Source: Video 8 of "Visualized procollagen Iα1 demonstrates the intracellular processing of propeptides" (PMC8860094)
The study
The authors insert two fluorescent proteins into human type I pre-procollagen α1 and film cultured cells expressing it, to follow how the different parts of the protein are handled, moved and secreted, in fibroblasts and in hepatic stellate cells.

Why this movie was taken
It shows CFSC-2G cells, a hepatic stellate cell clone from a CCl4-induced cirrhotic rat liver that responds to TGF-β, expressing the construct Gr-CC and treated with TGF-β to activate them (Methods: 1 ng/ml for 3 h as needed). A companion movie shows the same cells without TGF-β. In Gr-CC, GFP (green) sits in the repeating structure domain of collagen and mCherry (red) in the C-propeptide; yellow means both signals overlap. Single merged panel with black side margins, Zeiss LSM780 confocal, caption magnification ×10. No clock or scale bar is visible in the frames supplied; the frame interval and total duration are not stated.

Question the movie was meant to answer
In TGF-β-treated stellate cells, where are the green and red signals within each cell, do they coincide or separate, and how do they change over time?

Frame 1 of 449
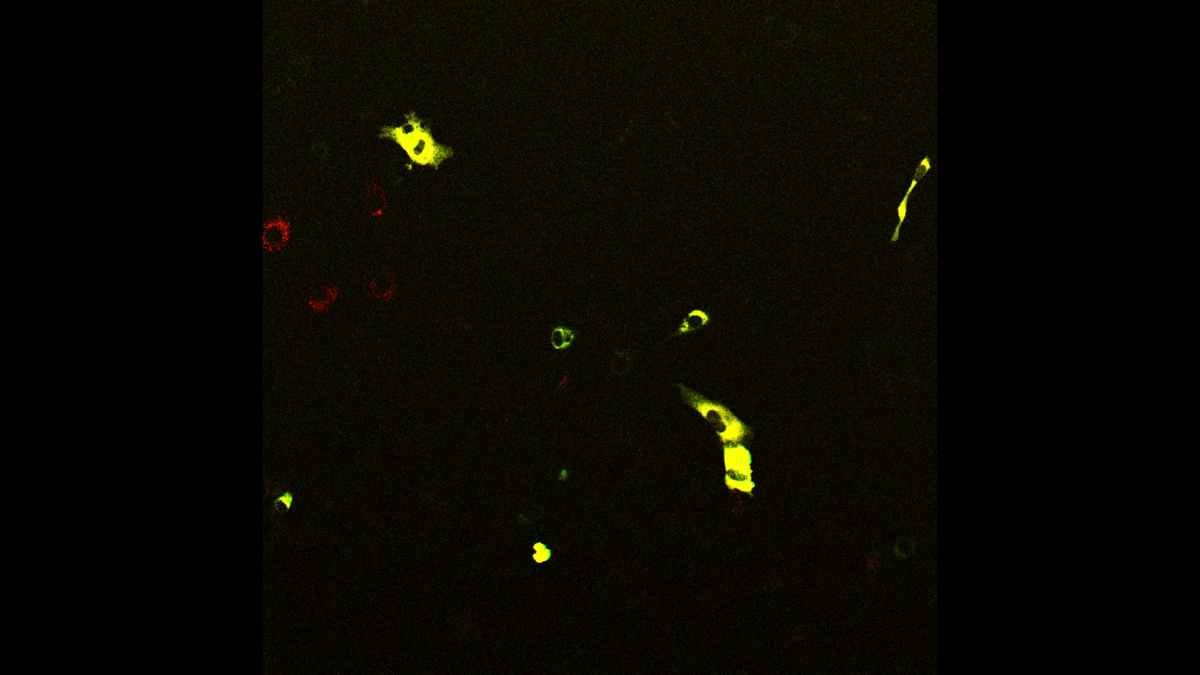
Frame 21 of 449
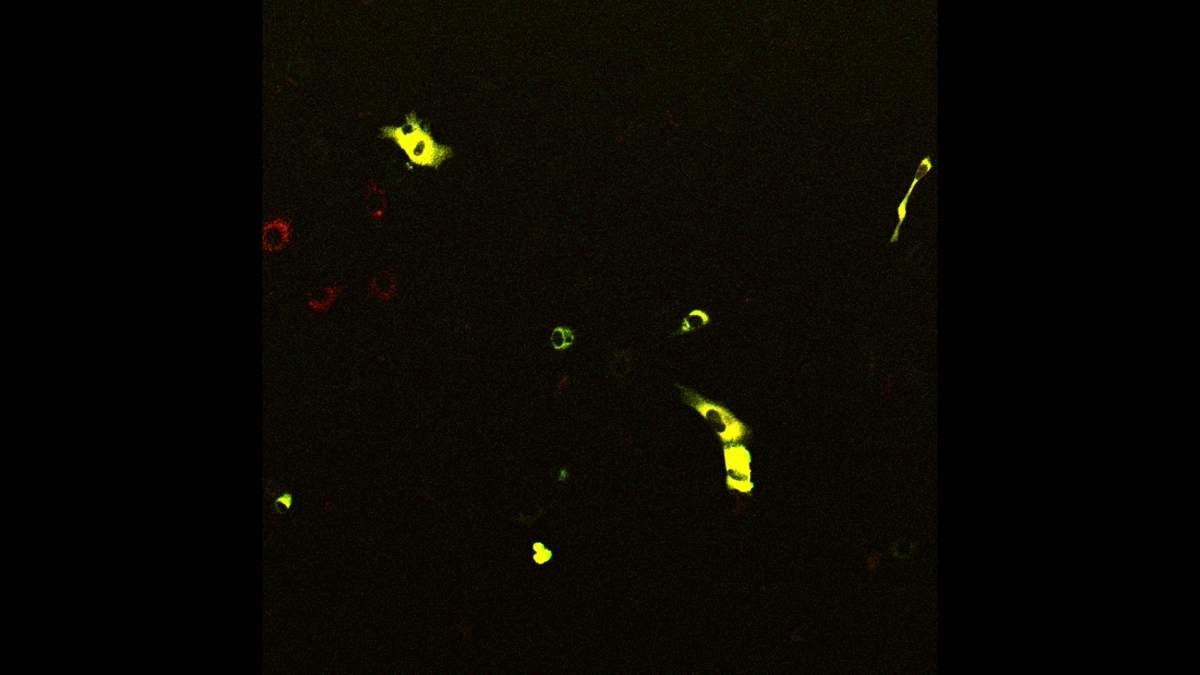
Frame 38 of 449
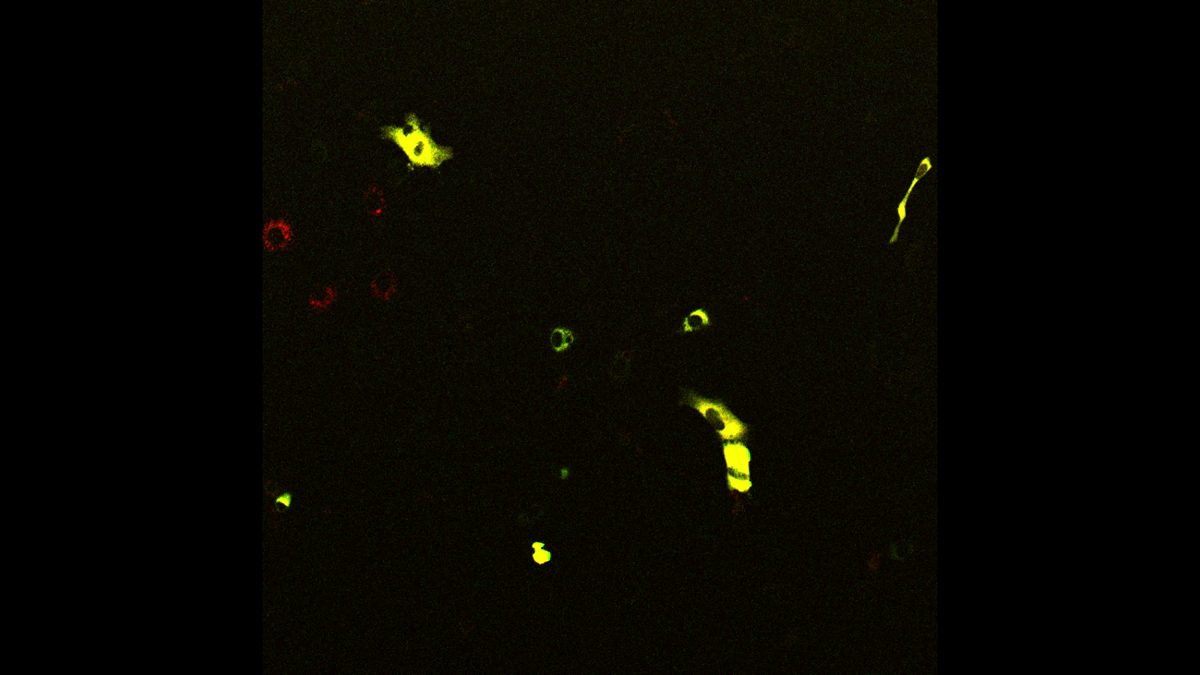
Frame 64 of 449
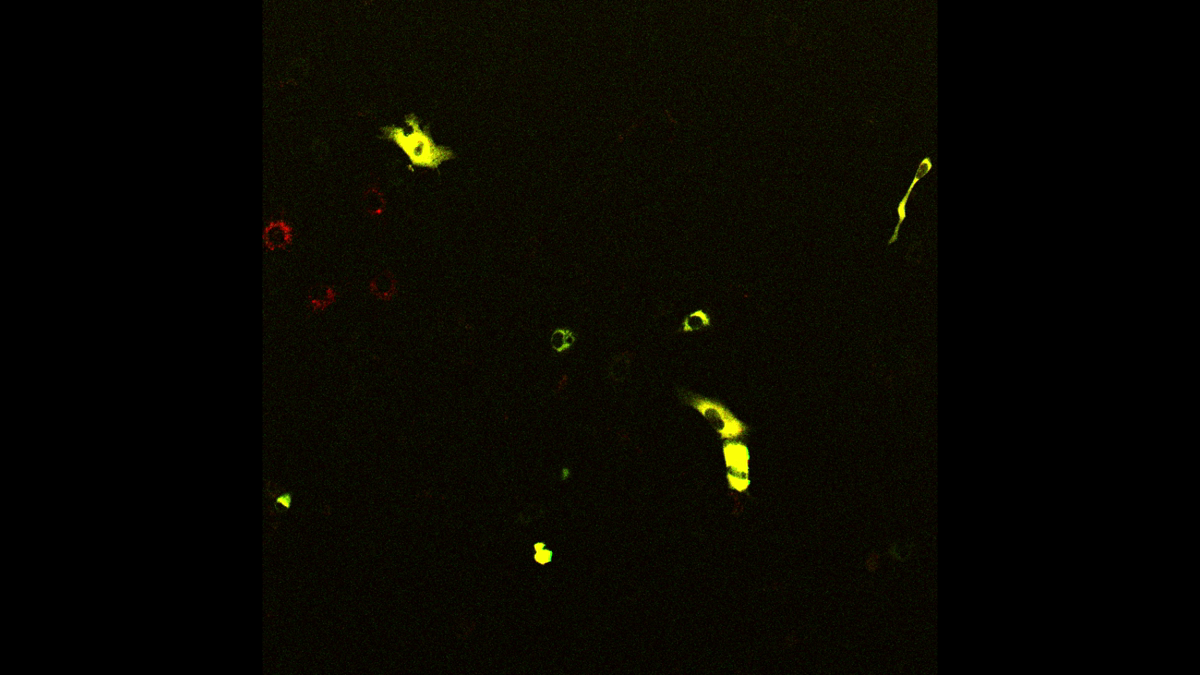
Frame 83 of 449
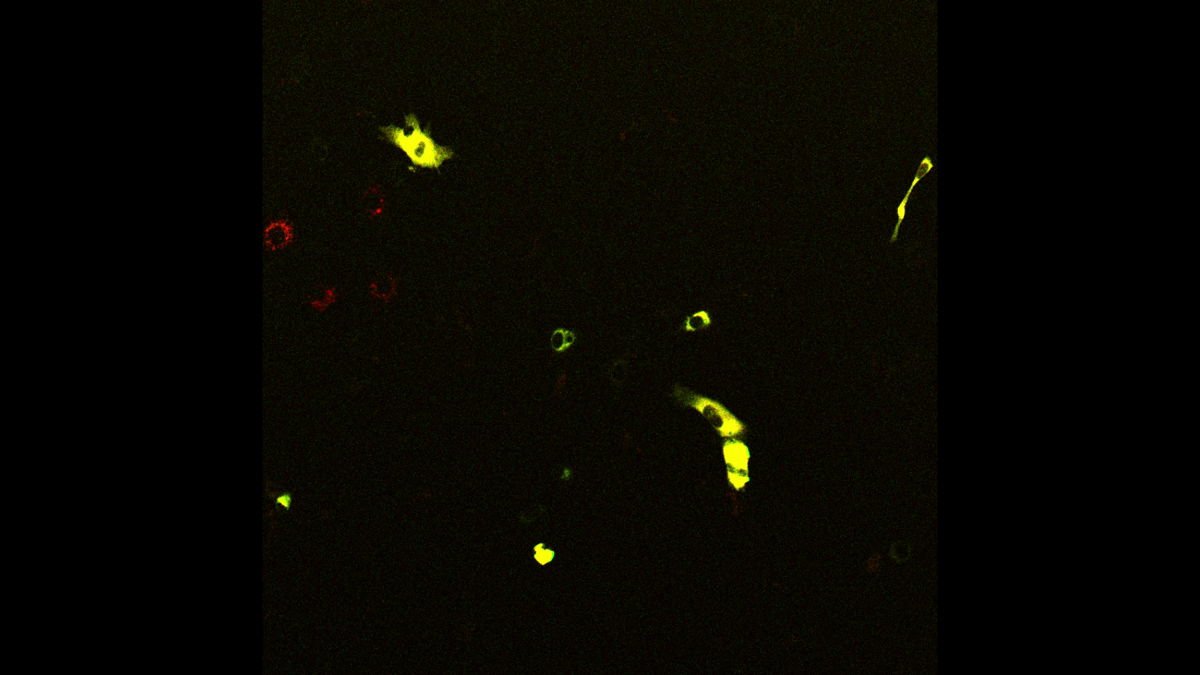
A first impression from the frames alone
A faint GFP ring and an mCherry-only patch sit side by side and change their relative position: possible tag separation in one cell, or two cells converging. Seen: a weak GFP-weighted ring lies beside a weak mCherry-only grainy patch from the first frame. The ring moves toward the patch, and by about 350-441 the two lie almost on top of each other, GFP above mCherry. They stay next to each other without becoming a mixed signal. The notes did not describe this pair. Inference: if both belong to one cell, this is the best candidate in the movie for the two collagen regions occupying different compartments, for example GFP in ER and mCherry in lysosomes or as retained C-propeptide. Two neighbouring cells would look the same because there is no membrane or nuclear marker. The signal is too weak to decide, but this bears directly on the question and qualifies the statement that no cell parts its tags.

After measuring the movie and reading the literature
Faint green ring and red-orange patch touch
A dim green-weighted ring and a dim red-weighted patch in one liver stellate-cell movie really do close up and touch, but the patch also contains green at every time point, and the movie cannot tell whether the two are parts of one cell or two neighbouring cells.

Whether this is one cell or two could not be tested directly: the movie has no outline, nuclear or lysosome marker, and no untransfected control. An indirect motion test came out partly against my preferred reading.

In Gr-CC, GFP marks the triple-helical part of procollagen and mCherry the C-propeptide, so green and red in different places in one cell could mean that it has cut or sorted its procollagen. The first reader pointed to a faint green ring beside a red patch. This is one pair in one movie.

The pair is real. Over about 30 acquired time points the patch stands far above local background in both colours. The separation falls from 31 to about 19 pixels by frame 203, then holds while the axis turns from 158 to 91 degrees; both bodies move, with drift below 2 pixels. They touch and pivot but do not lie on top of each other.

The colour was overstated. Patch green is above local background in 30 of 30 time points, and 4 of 4 brighter red cells show no such green, so it is not bleed-through. The ring carries red too, and its far side reddens over time (R/G 0.39 to 0.65) while the patch's ratio falls from 2.9 to 2.25, so the claim of no mixing holds only roughly.

The patch's ratio is ordinary: it is at the median of 22 red-weighted clusters, 19 of them 50 pixels or more from any of 11 listed rings. It is, however, the largest and second brightest.

For two cells (50%): no bridge in the early gap, opposite sideways displacement, a stop at contact distance, and puncta trailing on the far side. For one cell (42%): the two step together vertically even before contact (r=0.46, 10 steps, no time shift as high), unlike their relation to other tracked objects, and 4 other rings keep red-weighted granules at one pole. A weak link between touching cells would also do this. Ring-granule association depends on threshold (p 0.035-0.10). Debris: 8%.

What the granules are is untested. The paper shows C-propeptide-weighted lysosomes in fibroblasts but no processed C-propeptide in another activated stellate clone. Autofluorescence or acid-quenched GFP remain open. The untreated companion has 0 of 13 red-weighted objects by the same cut, with unmatched settings, so nothing about TGF-beta follows.

The paper does not mention the pair; Fig 6D shows an uncommented red-only cell. A real, ordinary contact between two faint objects that neither shows nor rules out tag separation.

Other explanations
1) One cell, GFP-weighted ER plus red-weighted granules at a pole or in a process: about 42% (raised). Seen for: shared y steps before contact; 4 of 11 listed rings with persistent polar granules by eye, (621,363), (297,67), (783,30), (913,252); C-pp-weighted lysosomes in NIH3T3 (Fig S9). Against: no bridge in the gap; no x coupling; ring-granule association is threshold-dependent: 7 of 11 within 35 px vs 3.5 expected, p=0.035 at threshold 4, but p=0.07 and 0.10 at 3 and 5, and 0.06-0.21 without this pair; the median-distance form gives p=0.003-0.007 at 3 and 4 but 0.11 at 5. Also against C-propeptide as the content: Fig S16 finds no processed C-pp band in activated CFSC-5H (not this clone).
2) Dead body or debris pushed by or stuck to the ring cell: about 8%. For: compact, constant red brightness. Against: gradual shape change, directed movement.
3) Drift, splicing, noise, red bleed-through as the cause of the pair or of patch green: excluded.
Granule content is a separate, untested question: autofluorescence, GFP-quenched procollagen or free C-pp-mCherry would look alike. 0 of 13 red-weighted objects in V7 speaks against pure autofluorescence, with unmatched settings.

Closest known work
PMC8860094 (opened, source; nearest): C-pp enriched over the triple-helical domain in lysosomes of NIH3T3 expressing Gr-CC (Fig S9). Same: red-weighted granules near GFP-weighted ER. Left as new: only a possible instance in TGF-beta-treated stellate cells, with no marker and unproved single-cell identity.
PMC6331724 (opened by search words): procollagen I and II delivered to LAMP1 lysosomes by Calnexin-FAM134B ER-phagy; cites about 20% of new procollagen I degraded in lysosomes. Same: procollagen in lysosomes is ordinary. Differs: MEF, Saos2, RCS, U2OS; no two-tag separation readout in the passages read.
PMC9497204 (opened by search words): CFSC-2G have pronounced endolysosomal vesicles and lipid droplets; no autofluorescence passage returned.
PMC6961211, PMC11864615 (listings only): tandem red/green reporters turn red-only in acidic lysosomes, so red weighting need not mean cleaved C-pp.
PMC13255678 (listing only): procollagen I condensates in the ER of activated human stellate cells; different phenomenon.

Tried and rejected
- Drift, repeated frames: handled or excluded.
- Bleed-through as source of patch green: rejected, 4 of 4 brighter red cells lack it.
- Patch as one of the red-only cells: rejected, log2 R/G 1.45 vs 4.3-6.3.
- Patch as unremarkable in every respect: rejected; ratio typical, but largest and second brightest of 22.
- 'Best candidate in the movie for tag separation': not supported; rings at (621,363) and (297,67) have granules nearer the ring.
- Ring-granule association: threshold-dependent.
- Co-motion: my earlier statement that shared motion was only a trend is withdrawn; y coupling survives detrending and precedes contact, x coupling is absent, steps are few.
- Drift-subtracted co-motion: not used, two of six references mis-tracked.
- V7 comparison: 0 of 13, unmatched settings, no TGF-beta claim.
- A check returned no output; redone in checks.

